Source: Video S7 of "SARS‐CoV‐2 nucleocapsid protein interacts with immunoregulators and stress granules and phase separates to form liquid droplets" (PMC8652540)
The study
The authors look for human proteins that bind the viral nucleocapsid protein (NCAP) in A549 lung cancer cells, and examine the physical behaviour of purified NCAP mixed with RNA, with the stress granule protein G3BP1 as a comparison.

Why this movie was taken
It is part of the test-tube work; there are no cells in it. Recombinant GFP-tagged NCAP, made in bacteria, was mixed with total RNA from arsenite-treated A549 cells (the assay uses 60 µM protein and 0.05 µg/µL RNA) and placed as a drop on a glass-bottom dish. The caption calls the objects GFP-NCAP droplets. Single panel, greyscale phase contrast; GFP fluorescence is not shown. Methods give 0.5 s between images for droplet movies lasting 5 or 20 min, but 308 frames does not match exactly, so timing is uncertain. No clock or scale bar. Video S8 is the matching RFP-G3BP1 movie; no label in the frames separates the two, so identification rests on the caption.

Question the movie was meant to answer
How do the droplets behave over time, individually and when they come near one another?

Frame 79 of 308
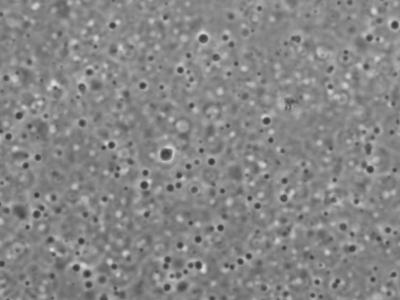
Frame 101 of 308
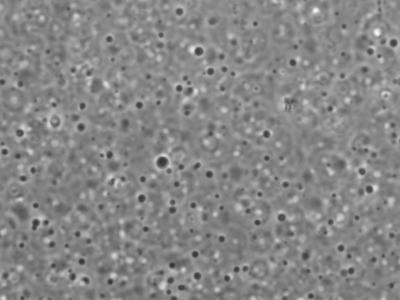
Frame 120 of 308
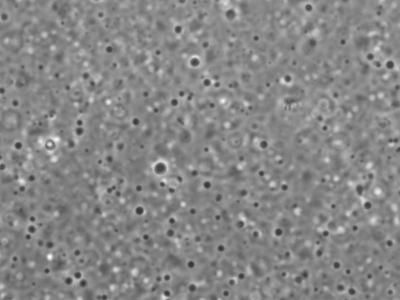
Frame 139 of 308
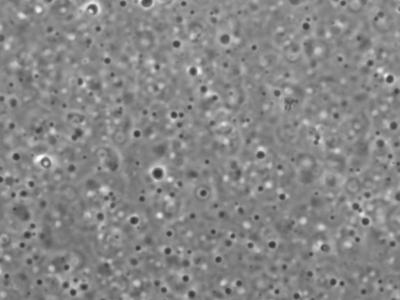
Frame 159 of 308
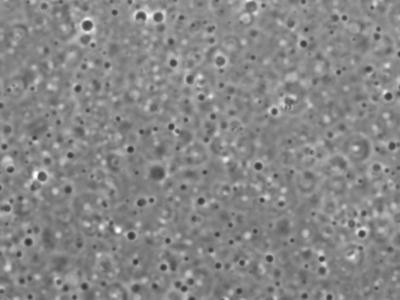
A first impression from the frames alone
Small droplets travel around the rim of larger ones without being absorbed. Seen: a small droplet appears as a shoulder on the largest droplet at frame 79, as a flank lobe at 88, and as a separate sphere downstream by 97-101. In a second case the order is reversed: a large droplet overtakes a small one. The small one is downstream at 229, forms a lopsided body at 237-239, lies at the upper flank at 254 and is clear of it by 264. In both cases the small partner follows the edge and does not cross the centre. Inference: two spheres at different depths should cross on arbitrary straight chords. Repeated rim-following suggests a real collision at the same depth, with the partners deflected around each other. That would mean a lubricating film or surface barrier (charge, or an RNA-rich shell) that resists coalescence. Two cases are few, and straight off-centre crossings remain possible.

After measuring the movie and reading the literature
Droplets pass without merging; surface barrier untested
In two passes between droplets of a viral protein, one pair overlaps so deeply in the picture that the two must be at different heights, while the other pauses beside its partner as if nearly touching and leaves unmerged, which does not yet show a protective surface.

The first reader saw two small nucleocapsid droplets travel round the edges of larger ones without being absorbed, and suggested real collisions resisted by a surface film. Depth was not recorded, so contact cannot be proved in either case. I followed both pairs at every frame.

Both droplets pass and leave intact, but what happens between differs.

In the second case (frames 223-271) a larger droplet overtakes a smaller. A two-disc fit puts their centres 3.6-4.7 px apart for about twelve frames, against a sum of radii of 7.7 px; another overlap model gives 5.8 px, still short. Intact spheres at one depth cannot do this. The reader's own refuting condition is met. Nor is the small droplet pushed: its downward speed is 0.31, 0.31 and 0.25 px per frame before, during and after. They pass at different depths, though sliding over the top is not excluded.

The first case (frames 66-108) is harder to dismiss. The small droplet fades at frames 77-80, then sits 7.2-8.3 px from the larger one's centre until frame 96. Its speed falls from 1.01 to 0.47 px per frame, matching its neighbour's 0.42, and recovers to 0.97. A stall alone occurs in 5-6% of distant pairs. A stall at contact distance occurs in only 0.07-0.18% of simulated non-interacting paths. This went against my first reading. I now think a brief near-contact more likely than not, with the caution that one event was chosen after the fact. Drag between close droplets would suffice.

The arc round the rim is less secure. Overlap is not darker than either droplet alone, and a test droplet inserted on that basis nearly vanishes inside the disc, its remnant displaced to the rim. The same effect undermines my pooled map of few droplets inside discs and many at rims.

A barrier remains untested. Published N-polyC condensates take 90 ± 30 s to fuse after contact; the stall is about 6 s if frames are 0.5 s apart. In Video S9 droplets on glass merge in 3 of 3 windows I selected. In S4, 12 of 22 listed close pairs separate again, but contact cannot be judged.

The paper mentions fusion and fission only; Figs 6 and 7 show no encounters. Failure of this protein's viral-RNA condensates to fuse is already published. One possible transient contact is what remains.

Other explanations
(1) Case 1 is also projection of droplets at different depths. For: wide spread of droplet speeds (vy 5th-95th percentile 0.03-1.16); rim bias of hidden droplets. Against: the end-fixed null, 0.07-0.18%. About 30%.

(2) Surface film or charged/RNA-rich shell resisting fusion (reader's claim). For: case 1 leaves unfused. Against: case 2 is not a same-depth collision; the stall is about 6 s if frames are 0.5 s apart, against 90 ± 30 s reported for fusion of N-polyC condensates; S9 droplets merge on glass in 3 of 3 selected windows, though glass may change fusion and those windows were picked, with saturation and a brightness jump near frame 72. About 8%.

(3) Brief adhesion or partial fusion then fission. For: lopsided outlines, speed matching in case 1. Against: sizes kept in case 2 and no reduced jitter there. About 4%, mostly case 1.

(4) Tracking or splice error. No duplicate frames; forward/backward agreement in case 2. In case 1 the first automatic fit lost the small droplet; the residual track replaced it.

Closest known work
NEAREST: PMC8553124 (opened at passages). N-polyC condensates fuse over 90 ± 30 s after contact; N-viral RNA condensates do not fuse after contact. Same protein and the same absence of fusion; different RNA. Left as new: one possible transient contact in flow with total cell RNA.

PMC11053090 (passages): condensates have charged interfaces; higher zeta potential could stabilise against fusion. Same proposed mechanism.
PMC7302208 (passages): N droplets fuse and settle at pH 7.4; at low pH resemble unfinished fusion.
PMC7699647 (passages): N-polyU phase separation; nothing on collisions in the passages read.
PMC11788481 and PMC8316449 (not opened; abstracts): simulations of arrested coalescence and surfactant-like clients.

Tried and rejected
- Pooled map around 8 large droplets: almost none of the dark small droplets inside 4.5 px, 3-fold excess at 6-7.5 px. Rejected as evidence of exclusion: the efficiency check assumed additive darkness, and with non-additive overlap droplets inside the disc nearly vanish; centring error may add to the excess.
- Six listed passes with minimum 5.6-7.5 px: same bias.
- Pair motion against distance: no special drop in relative steps at contact; cross-correlation rises mildly at close range in S7 and S8.
- Case 2 straight-line fit: deviations to 4.5 px, within or near random motion (95% 4.3-6.6 px for 0.5-0.7 px²/frame over 24-40 frames). Bend not diagnostic.
- My first draft called case 1 mostly projection (55%) and the finding an artefact. The stricter null went against that, so I changed both.

